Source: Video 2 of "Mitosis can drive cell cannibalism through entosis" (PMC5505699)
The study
The authors deplete the small GTPase Cdc42 from cultured human epithelial cells by RNA interference and study entosis, in which one living cell comes to lie completely inside another (a cell-in-cell structure). Entosis had mostly been studied in cells detached from their matrix; here the cells are attached to the dish.

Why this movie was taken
It is one of several long-term live recordings used to follow neighbouring cells in Cdc42-depleted 16HBE (human bronchial epithelial) monolayers. Single panel, widefield timelapse: DIC in grey with a blue overlay on the nuclei, most likely the DNA dye Hoechst (the caption mentions only DIC). The numbers 1 (white) and 2 (yellow) mark the two cells to follow. The printed clock, probably hours:minutes, runs from 08:13 to 16:33. The methods give one image every 8 min, but the number of distinct frames suggests a slightly shorter interval, so this is unsure. 20x objective; no scale bar is visible in the frames supplied.

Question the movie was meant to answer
How do the shape, nuclei and relative positions of cells 1 and 2 change over time, and how do the two cells interact?

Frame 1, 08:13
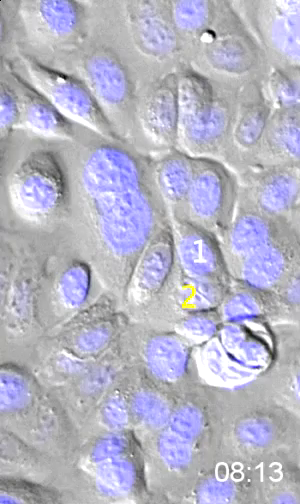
These are human bronchial epithelial cells growing attached as a sheet. Epithelial neighbours are normally held together by cadherin junctions, anchored below by matrix adhesions, and shaped by actomyosin tension under Rho-family GTPases. Cdc42 helps organise polarity, junctions and the mitotic cell cortex, and RNAi has depleted it here. In detached cells, entosis is known to start from cadherin contacts: Rho/ROCK-driven contractility makes one cell stiffer, and it pushes into a softer neighbour, ending in a vacuole where it may die, divide or escape. The movie tests whether attached neighbours can do the same, possibly when one rounds up and loosens from the dish.

At this point cells 1 and 2 are separate, closely apposed neighbours. Each has an oval interphase nucleus with no condensed chromosomes, and both cells are still fairly flat, so neither is visibly inside the other. Most of the sheet is likewise spread, but just beyond cell 2 a strongly rounded, refractile body holds nuclear signal and a curved internal boundary, perhaps an existing cell-in-cell structure, though overlapping rounded cells could look similar. Several cells have paired or very large, lobed nuclei, which suggests earlier failed divisions or cell fusion; without a control, I cannot attribute that to Cdc42 loss.

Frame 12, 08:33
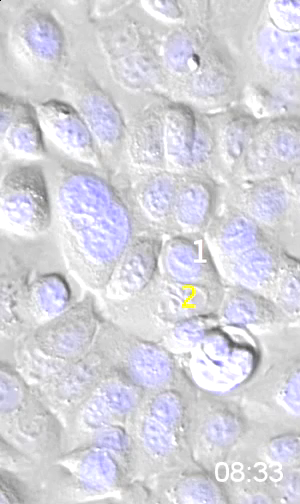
Cells 1 and 2 remain separate neighbours, but cell 1 is becoming more compact: its nucleus has gone from oval to nearly round and a sharper rim arcs around its far side. Cell 2 lies broad and granular against it, its nucleus faint and creased by bright folds. This could reflect cortical tension rising in cell 1 while it presses on a softer cell 2, but cell 1 could equally be rounding toward mitosis. I see no condensed chromosomes and no vacuole enclosing either cell. Nuclei pale across the whole field as the image brightens, so cell 2's weak DNA signal is not evidence of chromatin loss.

The sheet itself is mobile. A spindle-shaped neighbour pulls in its long tail and becomes lens-shaped, and cells above the pair shift toward it, probably through actomyosin contraction and migration. The refractile body beside cell 2 has become more spherical and keeps its curved internal boundary, which fits a cell-in-cell structure but does not prove one.

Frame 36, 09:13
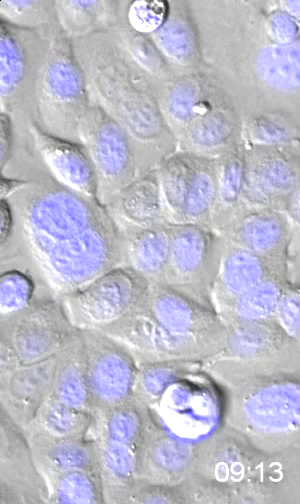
Cell 1 has relaxed and re-spread instead of rounding further, so its earlier compaction was reversible and did not lead into mitosis in this interval. Its nucleus goes from nearly round back to a smooth oval without condensing, and the sharp rim around it gives way to a broad, flat margin drawn out into a point away from cell 2's nucleus. The pair therefore still looks adherent, with no sustained contractile rounding.

The two cells are nevertheless packing more tightly. Their nuclei close the gap over about half an hour, and cell 1's nucleus now touches or partly overlaps cell 2's, which keeps its bright folds. Those folds may reflect compression or a soft, wrinkled nuclear envelope. The border between the cells is hard to trace, so cell 1 could be riding over cell 2, starting to push into it, or even sharing its cytoplasm; no vacuole encloses either one.

The neighbouring refractile body stays rounded, with a distinct nucleus-containing compartment inside, which modestly strengthens the cell-in-cell reading.

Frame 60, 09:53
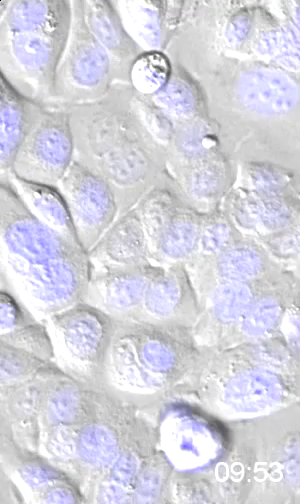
Cells 1 and 2 now overlap so closely that one may be indenting the other, the first sign in this movie of possible invasion rather than simple contact. Over the first 20 minutes cell 1's nucleus slides across cell 2's. It then lies as a smaller, compact oval beside cell 2's creased nucleus, which is pressed into a crumpled band along that side with a curved boundary between them. The pair's broad, pointed outline also draws in to one rounder contour. This fits a tense cell indenting a softer host, as in entosis, but it does not show which cell is which: cell 2's nucleus is the one being deformed, yet the rounded margin lies mainly around cell 2's side. I cannot trace a complete vacuole, so one cell could simply be lying on the other. Cell 1's chromatin stays uncondensed, arguing against mitosis; pale nuclear signal is again field-wide.

The surrounding sheet is converging: cells above move down more than the pair, while the large-nucleated neighbour beyond it moves up against that flow. Crowding may therefore add compression.

The refractile body no longer shows a clear inner compartment, weakening my earlier cell-in-cell reading. Its nuclear signal has drawn into a dense central clump, so it may instead be a rounded mitotic cell.

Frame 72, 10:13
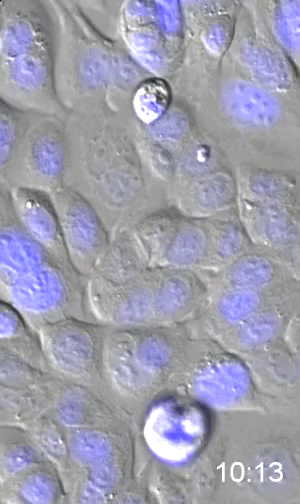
Cell 1 remains lodged against cell 2, but the apparent invasion has not visibly advanced. Ten minutes in, a curved boundary still cups cell 1's compact, round nucleus and cell 2's nucleus is still creased beside it. By 10:13 that boundary is hard to follow and cell 2's pale nucleus looks broader and less sharply crumpled, with the two nuclei still touching. This could mean that cell 1's push eased, as its earlier compaction did, or that it settled deeper. The whole field loses contrast here, so the fading boundary alone cannot decide. I still see no closed vacuole, and cell 1's chromatin stays uncondensed.

The neighbour with the large nucleus crawls steadily toward the pair while drawing in its broad margin, leaving a thin straight edge behind it; probably its rear contracts as it migrates. The refractile body shifts the same way and becomes more spherical. Its irregular nuclear signal could reflect mitosis, death or a cell-in-cell structure. Crowding around the pair is therefore increasing, and may press the two cells together.

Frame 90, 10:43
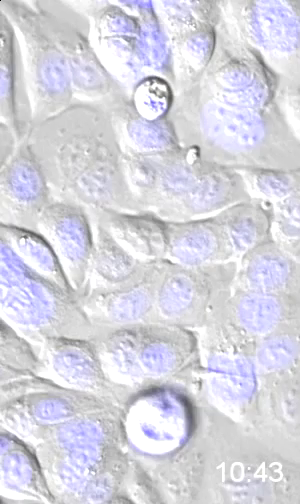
The apparent invasion loosens rather than advances: cells 1 and 2 re-spread while staying in close contact. At 10:23 and 10:33 a rounded margin still sets cell 2's pale, folded nucleus apart from cell 1's nucleus beside it. By 10:43 that margin is hard to follow, cell 1's nucleus lies as a smooth, compact oval beside cell 2's, and the pair's outline has stretched toward the large-nucleated neighbour, ending in an angular edge against it. Probably cortical tension has eased and adhesion to matrix and neighbours is pulling the pair flat, though overlap or partial enclosure remains possible beneath a brighter image.

The large-nucleated cell has stopped advancing and now abuts the pair across a sharp, straight border, perhaps a junction under tension. The refractile cell stays spherical and is most likely in mitosis: its chromatin forms a crosswise bar at 10:23, with a second arm standing off it at 10:33, and a curved bar is still there at 10:43. A bar that neither splits nor disperses for at least 20 minutes fits metaphase, and the extra arm would fit a misaligned or multipolar plate, though the bright, thick cell hides detail.

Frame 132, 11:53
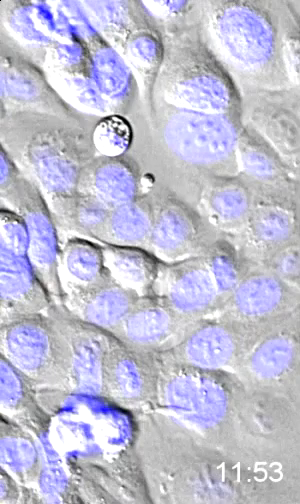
Cells 1 and 2 resolve into two side-by-side cells, and cell 1 probably begins to enter mitosis. Their nuclei still touch at 11:33, but by 11:53 they stand apart with a fine border between them. Cell 1's chromatin turns coarse and granular from 11:33 and by 11:53 is a small, dense oval of thick clumps, as expected as chromosomes condense in prophase. Cell 2's folded nucleus stays uncondensed and narrows into a column pointing at the refractile cell, probably stretched by adhesion and crowding. I see no enclosing vacuole, so the invasion suggested at 09:53 was most likely reversible overlap or indentation.

The refractile cell, rounded since the first frame, leaves its long arrest-like state violently. It holds its chromatin bar to 11:03, buckles by 11:13 as the bar becomes a curved clump, then erupts into large blebs by 11:23 and is still a lobed mass at 11:53, with nuclear signal spread irregularly through it. Blebbing reflects actomyosin squeezing a cortex that detaches from the membrane. After more than three hours rounded, this could be death in mitosis or an abnormal exit from it, since both can bleb; blebbing alone does not decide. Nothing shows that the pair caused it.

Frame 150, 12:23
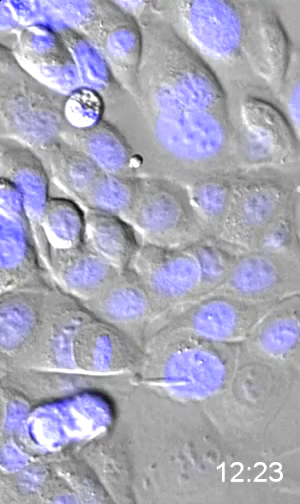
Cell 1 is now in mitosis, rounding up against cell 2 and perhaps into it. Its chromatin is still a clumped oval at 12:03, narrows to a bar by 12:13, and by 12:23 is a compact plate in the middle of a cell with a newly distinct, rounded border, as expected for metaphase seen edge-on.

Cell 2's nucleus stays uncondensed, thin and folded along the curved border, and a broader contour arcs around both cells, so cell 2 may be wrapping cell 1. Mitotic cells generally stiffen their cortex through RhoA-driven actomyosin while loosening from matrix, which could let cell 1 indent a softer, spread neighbour, much as in entosis. I cannot confirm full enclosure: cell 1 could still be only cupped or overlapped.

The blebbed cell draws in from a lobed mass to a smooth lozenge and pulls away, leaving a taut straight edge along the pair. Losing its blebs and regaining a smooth surface argues against simple collapse, and a crescent boundary inside one end hints at a separate rounded compartment.

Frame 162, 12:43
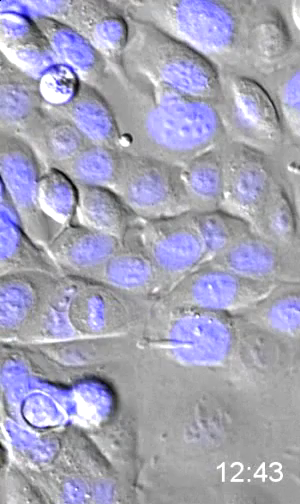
Cell 1 stays in metaphase, and the case that cell 2 surrounds it grows stronger. Its chromosomes remain a narrow plate, uneven along its edges but not separating, while the cell's border sharpens into an almost continuous oval. Mitotic cortical stiffening probably maintains that rounded form. Cell 2's folded, uncondensed nucleus bends against one side, and a broader outer contour leaves cytoplasm on the far side too. If that cytoplasm belongs to cell 2, cell 1 is largely enclosed; deep cupping or a flat neighbour passing beneath could look similar. A plate that has lasted about 30 minutes does not yet indicate arrest.

The former refractile cell pinches from a lozenge into a dumbbell by 12:33, then into a bright sphere and a crisp-rimmed round compartment, still bridged by nuclear signal. This favours a late, abnormal division after its long mitosis, although fragmentation of a dying cell is still possible. The rimmed compartment looks flatter, within the thickness of the sheet, and could be a cell-in-cell structure or simply overlap.

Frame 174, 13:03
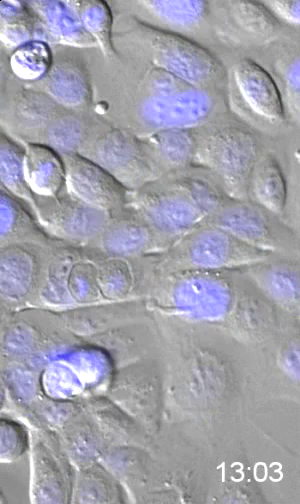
Cell 1 completes chromosome segregation and divides while still nested against cell 2, confirming that its earlier rounding was mitotic. By 12:53 its plate has split into two similar, parallel chromatin masses; by 13:03 a curved cleft separates two rounded daughters. The spindle has pulled the chromatids apart, and an actomyosin ring has probably pinched the cell; whether a thin bridge remains is unresolved. Division soon after the plate argues against prolonged arrest.

The daughters' sharp rims set them apart from the surrounding cytoplasm. One faces cell 2's uncondensed, pushed-aside nucleus, while the other lies farther out in the same broad contour, where cytoplasm continues past it. This strengthens the view that cell 1 entered cell 2 and divided there, although deep cupping or overlap remains possible. Their nuclear signal pales along with the whole field, so it cannot show chromatin decondensing.

Nearby, the bright sphere and rimmed compartment draw back together instead of separating, leaving their fate uncertain.

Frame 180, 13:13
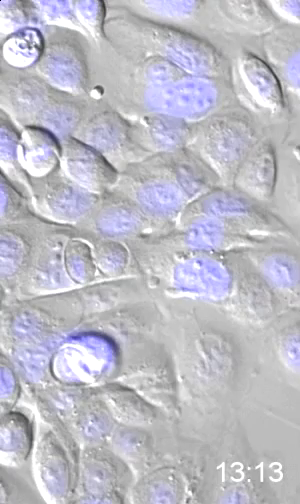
Cell 1's two daughters stay nested against cell 2 and begin to differ. The daughter beside cell 2's displaced nucleus lengthens into a narrow oval with a small, dense nucleus low in its body, while the outer one stays rounder and its nucleus looks broader and paler. The outer daughter is probably rebuilding an interphase nucleus, with its sibling lagging or squeezed, though the field-wide brightening makes the paleness weak evidence. Their rims stay crisp, so neither is flattening onto the dish as daughters in a sheet usually do; confinement by cell 2 would explain that, but ten minutes is short.

Farther up the sheet, another rounded cell gathers irregular chromatin into a bar, probably metaphase. It bulges with strong DIC relief, whereas the daughters have thin, low-relief rims. That suggests they sit within the layer's thickness, favouring enclosure over riding on top, though not excluding a deep cup.

The bright sphere and rimmed compartment now share almost one outline, which weakens the case for a completed division.

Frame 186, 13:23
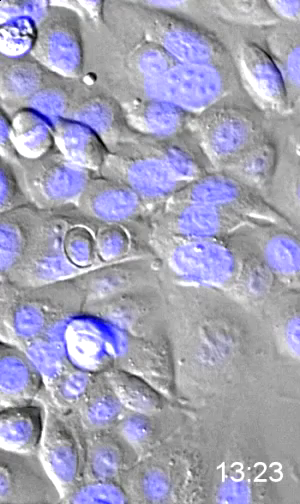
Cell 1's daughters now look more alike, each held as a separate, smooth-rimmed body within cell 2's broad outline. The one beside cell 2's nucleus shortens from a narrow oval towards a rounder shape, and both contain a small, compact nucleus with no chromosome arms or plate. Both are probably rebuilding interphase nuclei, so the lag I suggested at 13:13 was probably transient squeezing or a focus effect; nuclear signal strengthens across the whole field and cannot report chromatin state here.

Twenty minutes after the cleft appeared, neither daughter has spread. Their nearly complete rims, with cell 2's cytoplasm and displaced nucleus alongside, fit two inner cells in one or two entotic vacuoles, though a vacuole membrane cannot be told from the daughters' own edges.

The rounded mitotic cell farther up the sheet gathers its chromatin into a clearer diagonal plate, without anaphase. The bright sphere now lies largely over its rimmed compartment, leaving only a sliver of rim beyond it, so whether these are two bodies or one cannot be judged here.

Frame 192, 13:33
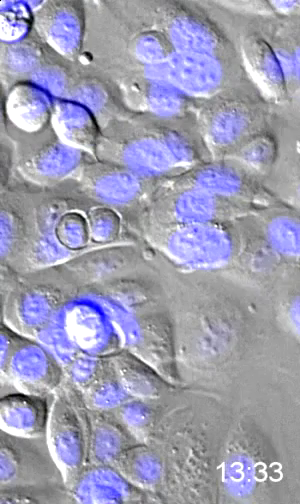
Cell 1's daughters stay as two separate, rounded bodies within cell 2's broad outline, with little change half an hour after the cleft appeared. Both keep crisp rims and compact, uncondensed nuclei. The one beside cell 2's displaced nucleus is a little rounder, while the outer one looks more angular where it abuts its sister. Neither spreads, which still fits confinement in an entotic vacuole. Their intact outlines show no sign of death or escape, though the vacuole membrane remains unresolved.

Farther up the sheet, the mitotic cell becomes more spherical but its plate is no longer distinct. The spindle may have tilted or focus shifted; I see no separated chromatids.

The bright sphere slides aside to show more of the crescent-edged, nucleus-bearing compartment beside it; overlap, abnormal division and cell-in-cell all remain open.

In the large multinucleate cell above, a small round nucleus sits within its own clearer rim, possibly another inner cell.

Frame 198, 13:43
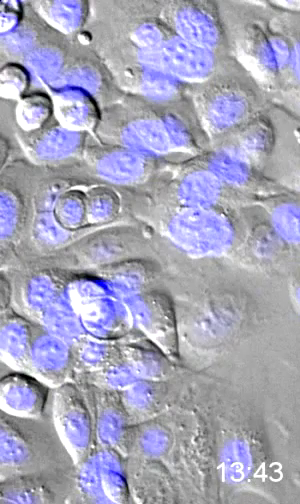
Cell 1's daughters remain as two rounded bodies inside cell 2's outline, 40 minutes after the cleft, but they now press together. The one beside cell 2's displaced nucleus swells from an oval to nearly a circle, and its rim overlaps its sister's. Probably both are being held in one tight space, with a slight rotation or tilt adding to the overlap. Their nuclei are small, round and intact, so neither looks dead, and neither has spread or escaped.

Farther up the sheet, the rounded mitotic cell has divided into two refractile daughters, so its lost plate at 13:33 was probably the onset of segregation or a tilted spindle. Whether these daughters flatten will offer a useful comparison with cell 1's. Their neighbour rounds up too, with thin, probably retraction, fibres at its ends, perhaps entering mitosis.

The bright body's rimmed compartment is larger and contains nuclear signal, but the bodies overlap, so cell-in-cell remains unproven.

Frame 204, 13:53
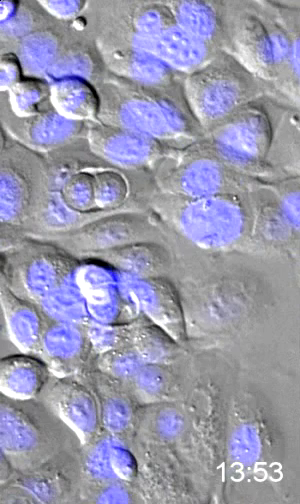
Cell 1's daughters stay rounded and tightly paired within cell 2's broad outline, now 50 minutes after the cleft. The outer daughter fills out from an angular shape to nearly round, and the two press together inside an almost continuous outer contour. A shared entotic vacuole would explain this, though its membrane still cannot be separated from their own edges. Their nuclei are intact and uncondensed, so neither daughter looks dead. Cell 2's nucleus keeps its place beside them as the whole field shifts, so they are not escaping.

Farther up the sheet, one newly divided daughter is already losing its spherical shape and gaining a broader, irregular edge, perhaps starting to re-spread. That contrast supports confinement of cell 1's daughters. The rounded neighbour remains spherical without a clear metaphase plate.

In the bright body, nuclear signal withdraws to one side of the rimmed compartment, leaving a nucleus-free crescent. This could be a vacuole around a shrinking inner cell, or nuclei sliding out of overlap.

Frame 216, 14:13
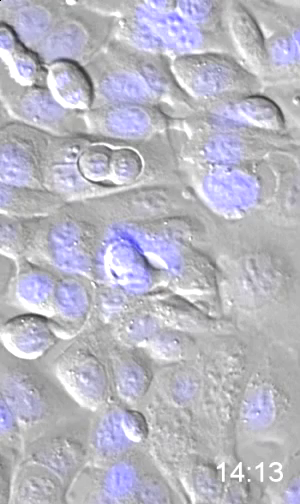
Cell 1's daughters stay paired beside cell 2's displaced nucleus 70 minutes after the cleft, and neither re-spreads nor escapes. Their shared contour is a smooth oval at 14:03, but by 14:13 it dips between them into a figure-eight. Probably cortical tension rounds each daughter while a close-fitting vacuole follows their surfaces; equally, this line may be only their own edges. Both nuclei remain intact and uncondensed and hold about as much DNA dye as cell 2's nucleus, giving no sign of death, and the pair moves along with cell 2's nucleus.

Farther up the sheet, the divided daughters remain narrow and refractile, so the re-spreading I suggested at 13:53 has not progressed and is weaker support for confinement. Their rounded neighbour shows a bar of chromatin at 14:03, compatible with metaphase, then elongates by 14:13 with two separate chromatin masses toward its ends: anaphase.

The bright body draws into one creased oval filled with nuclear signal, but the nucleus-free crescent does not vanish: it persists as a bright lens along one side, beneath bent outside nuclei. A stable gap beside a compact body favours an inner cell in a vacuole over shifting overlap.

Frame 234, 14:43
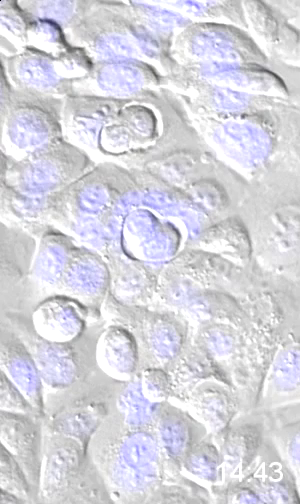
Cell 1's daughters stay confined beside cell 2's folded nucleus 100 minutes after the cleft, but they are shifting against each other and losing DNA signal. They press together across a curved interface at 14:23; by 14:43 the outer daughter has ridden up alongside its sister and their shared contour is scalloped. Shallow blebbing or cortical contraction within a close-fitting vacuole could explain this. The outer daughter's rounded edge seems to sit just inside the contour, a hint of a separate vacuole membrane, though DIC shading can double an edge. Their DNA signal roughly matches cell 2's at 14:23 but is only about 40% of it by 14:43. This is more than the field-wide paling, so their chromatin, their dye supply or their focus is changing; the nuclei still look whole, so I see no death or escape.

Farther up the sheet, the anaphase cell becomes two spheres by 14:23. By 14:43 they are lower and less spherical, probably beginning to re-spread, a contrast that supports confinement of cell 1's daughters.

The bright body is now a sharply rimmed, heart-shaped form cupped by an arc of nuclei and a clear crescent, which strengthens cell-in-cell again. Below it, a teardrop-shaped neighbour rounds up as its chromatin becomes patchy, probably entering mitosis; I see no plate.

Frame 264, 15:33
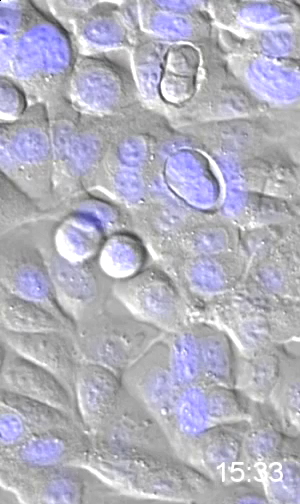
Cell 1's daughters remain held beside cell 2's folded nucleus two and a half hours after the cleft, but their packing changes. They first slide together from a figure-eight into one oval; by 15:23 they lie end to end across a sharp partition, and by 15:33 their shared contour is narrower with a shallow waist. A close-fitting vacuole probably constrains them while cortical contraction reshapes them. Transient ruffling of the outer edge at 15:13 could be blebbing. At 15:23 a narrow wedge opens between the daughters and the outer contour at the partition, a better hint of a separate vacuole wall. Their nuclear signal is down to about a quarter of cell 2's from 15:03, so chromatin degradation, poor dye access or different focus are possible; collapse or escape is not visible.

Below, two neighbouring cells round up one after the other, each probably entering mitosis. The first is already spherical with clumped chromatin at 14:53. The second still has a granular nucleus just above it then; by 15:03 that nucleus has gone and a second sphere of nearly the same size holds clumped chromatin. Both show a bar of chromatin at 15:13, compatible with metaphase. An egg-shaped neighbour re-spreads without dividing, so its rounding did not require mitosis.

The heart-shaped body smooths into an oval, with multilobed nuclear material inside a crescent-edged rim and outside nuclei bent around it, strengthening cell-in-cell.

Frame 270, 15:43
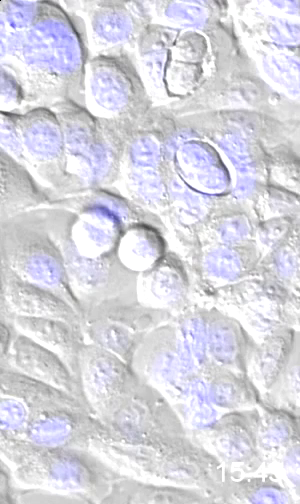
Cell 1's daughters are still held beside cell 2's nucleus, but their shared outline has lost its smooth, rounded form. The waisted contour of 15:33 becomes angular, with a nearly straight side against cell 2's nucleus and a ragged outer edge, while the partition between the daughters persists. Either their cortical tension is falling or cell 2 is pulling unevenly on a close-fitting vacuole; renewed blebbing at the outer edge is also possible. Their nuclear signal remains very weak, perhaps an early sign of decline, but the whole field brightens here and neither daughter has collapsed, spread or escaped.

The two refractile spheres below stay round, about 40 minutes after the second one formed, with no chromatid separation visible. They seem to be two delayed mitotic cells rather than sister cells, so they say nothing about how fast daughters normally re-spread. The cell beside the spheres pulls in its pointed margin and rounds without condensing its chromatin, probably by contracting and loosening from matrix.

The neighbouring oval body keeps its crisp rim and multilobed nuclear material, still compatible with cell-in-cell.

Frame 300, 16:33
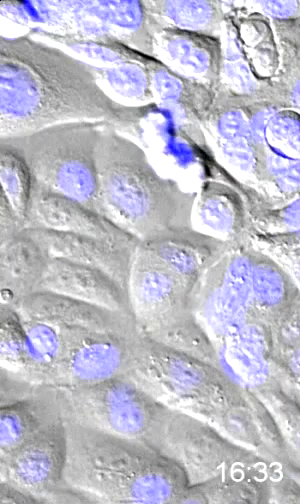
Cell 1's daughters end the movie still held beside cell 2's folded nucleus, three and a half hours after the cleft, without escape. The ragged outline of 15:43 was reversible: it smooths into an oval by 16:03. At 16:03–16:13 a shaded wedge opens between the lower daughter and the outer contour on cell 2's side, as expected if a vacuole wall is separate from the daughter's own surface. By 16:33 the contour is narrow and beaded with small rounded projections around two still-plump bodies. In other adherent cell lines, inner cells at the second stage of entosis shrink and send short protrusions to the vacuole wall before any degradation (PMC5624876); the beading resembles that, though without clear shrinkage. Their nuclear signal is almost absent, under a quarter of cell 2's, so field-wide paling cannot explain it. Early degradation and poor dye access or retention are both plausible. Full enclosure stays likely but unproven.

Below, both mitotic spheres bleb. The smaller has lost its smooth edge by 15:53 and both are heavily lobed from 16:13 to 16:33. Death in mitosis is likely, but the first refractile cell blebbed just as hard at 11:23 and later became smooth again, so this stays open; the strong nuclear signal at 16:33 lies in their shadowed side and is weak evidence of chromatin collapse.

The neighbouring oval body briefly pinches by 16:13, yet keeps its crisp, nucleus-bearing rim among outside nuclei, still supporting cell-in-cell.

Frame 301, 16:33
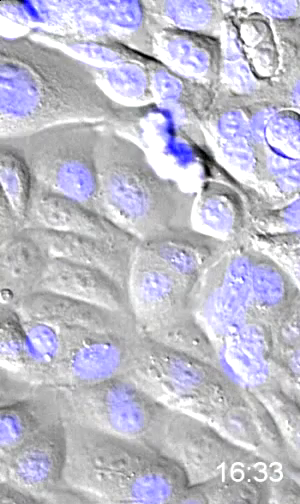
The system has not moved on: this frame carries the same clock as the last one and matches it, so it adds no elapsed time and no new event. Cell 1's daughters are still two rounded bodies in a beaded contour beside cell 2's nucleus, neither escaped nor visibly collapsed. Whether they would later be degraded, released or divide again is beyond this recording.

Their lost DNA signal must be read with care. Several flat, apparently healthy cells in the sheet show nuclei with nucleoli in DIC but almost no DNA-dye signal, so staining is very uneven between cells. The daughters did carry signal earlier, so its loss remains notable, but with no visible shrinkage altered dye access or retention is about as plausible as entotic degradation.

The movie therefore best supports cell 1 dividing while nested in attached cell 2, with daughters probably retained inside. Without a control here, it cannot by itself assign this to Cdc42 loss.

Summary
Epithelial neighbours stay in a sheet by balancing cell-cell adhesion and matrix adhesion against actomyosin tension. Here an attached cell, 1, probably entered its attached neighbour, 2. They began apposed and fairly flat (08:13). The cells compacted and overlapped around 09:53, but the pair re-spread (10:43) and lay side by side by 11:53, so that first contact was reversible. Cell 1's chromatin then condensed (11:33–11:53) and it rounded with its chromosomes on a metaphase plate (12:13–12:43), while cell 2's uncondensed nucleus was pushed aside and folded. Mitotic cortical stiffening and loosening from matrix, known from other work, probably drove this. Chromatids separated by 12:53 and two daughters were present by 13:03. The daughters stayed rounded and paired within cell 2's outline, shifting between figure-eight, oval and beaded forms until 16:33, without visible escape or collapse, while their DNA signal faded from 14:33. Nearby, a cell rounded since 08:13, with a chromatin bar at 10:23–11:03, blebbed at 11:23, pinched, and ended as a crisp-rimmed body ringed by other nuclei, a probable second cell-in-cell structure. Other cells divided and re-spread, and two more mitotic cells blebbed after 15:53, possibly dying.

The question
The movie answers it partly. Cell 1 changes from flat to compact, re-spreads, rounds and divides; cell 2 stays broad and in interphase, its nucleus displaced and creased. Their positions go from adjacent (08:13), through transient overlap (09:53), to cell 1 nested in cell 2 (12:23–12:43). Division at 12:53–13:03 is clear, and so is the daughters' persistent pairing beside cell 2's nucleus (13:13, 14:13, 16:33). Entosis of a mitotic cell is the best reading. Small gaps between daughters and outer contour (15:23, 16:03–16:13) support a vacuole, and an engulfed cell in another clip of this study has the same crisp, low rim. Complete enclosure is still unproven, because widefield DIC cannot exclude deep cupping. Without a control, the movie cannot assign this to Cdc42 loss; a clip of MCF7 cells from the same study, with no depletion mentioned, also shows a cell enclosed after a division.

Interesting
First, the lasting nesting began with mitosis, whereas the earlier interphase overlap reversed, and the second probable inner cell also came from a rounded, apparently mitotic cell. Mitotic stiffness may therefore make invasion succeed. Confidence is moderate, from one clear pair and one less clear case. Confocal imaging with differently labelled membranes and histones, plus mitotic arrest or ROCK inhibition, would test it.

Second, the daughters' DNA signal matched cell 2's until 14:23, fell to about 40% of it by 14:43 and was under a quarter by 16:33. This could mean early degradation inside cell 2, or poor dye access. Some healthy-looking flat cells are also dim, the daughters do not visibly shrivel, and in the MCF7 clip a shrivelling inner cell keeps its DNA signal, so confidence in degradation is low. A histone-fluorescent-protein reporter with LC3 and LysoTracker imaging would separate these.

Third, large, lobed or multiple nuclei are common, and the second inner body sits among several nuclei. Inner cells may obstruct their host's cytokinesis, as proposed for entosis elsewhere (PMC10907354), or division may fail independently: three rounded cells here ended apparent mitoses in blebbing rather than clean division. The large nuclei are clear; the cause is a guess. Lineage tracking from before knockdown, with non-targeting and Cdc42-rescue controls, would test it.

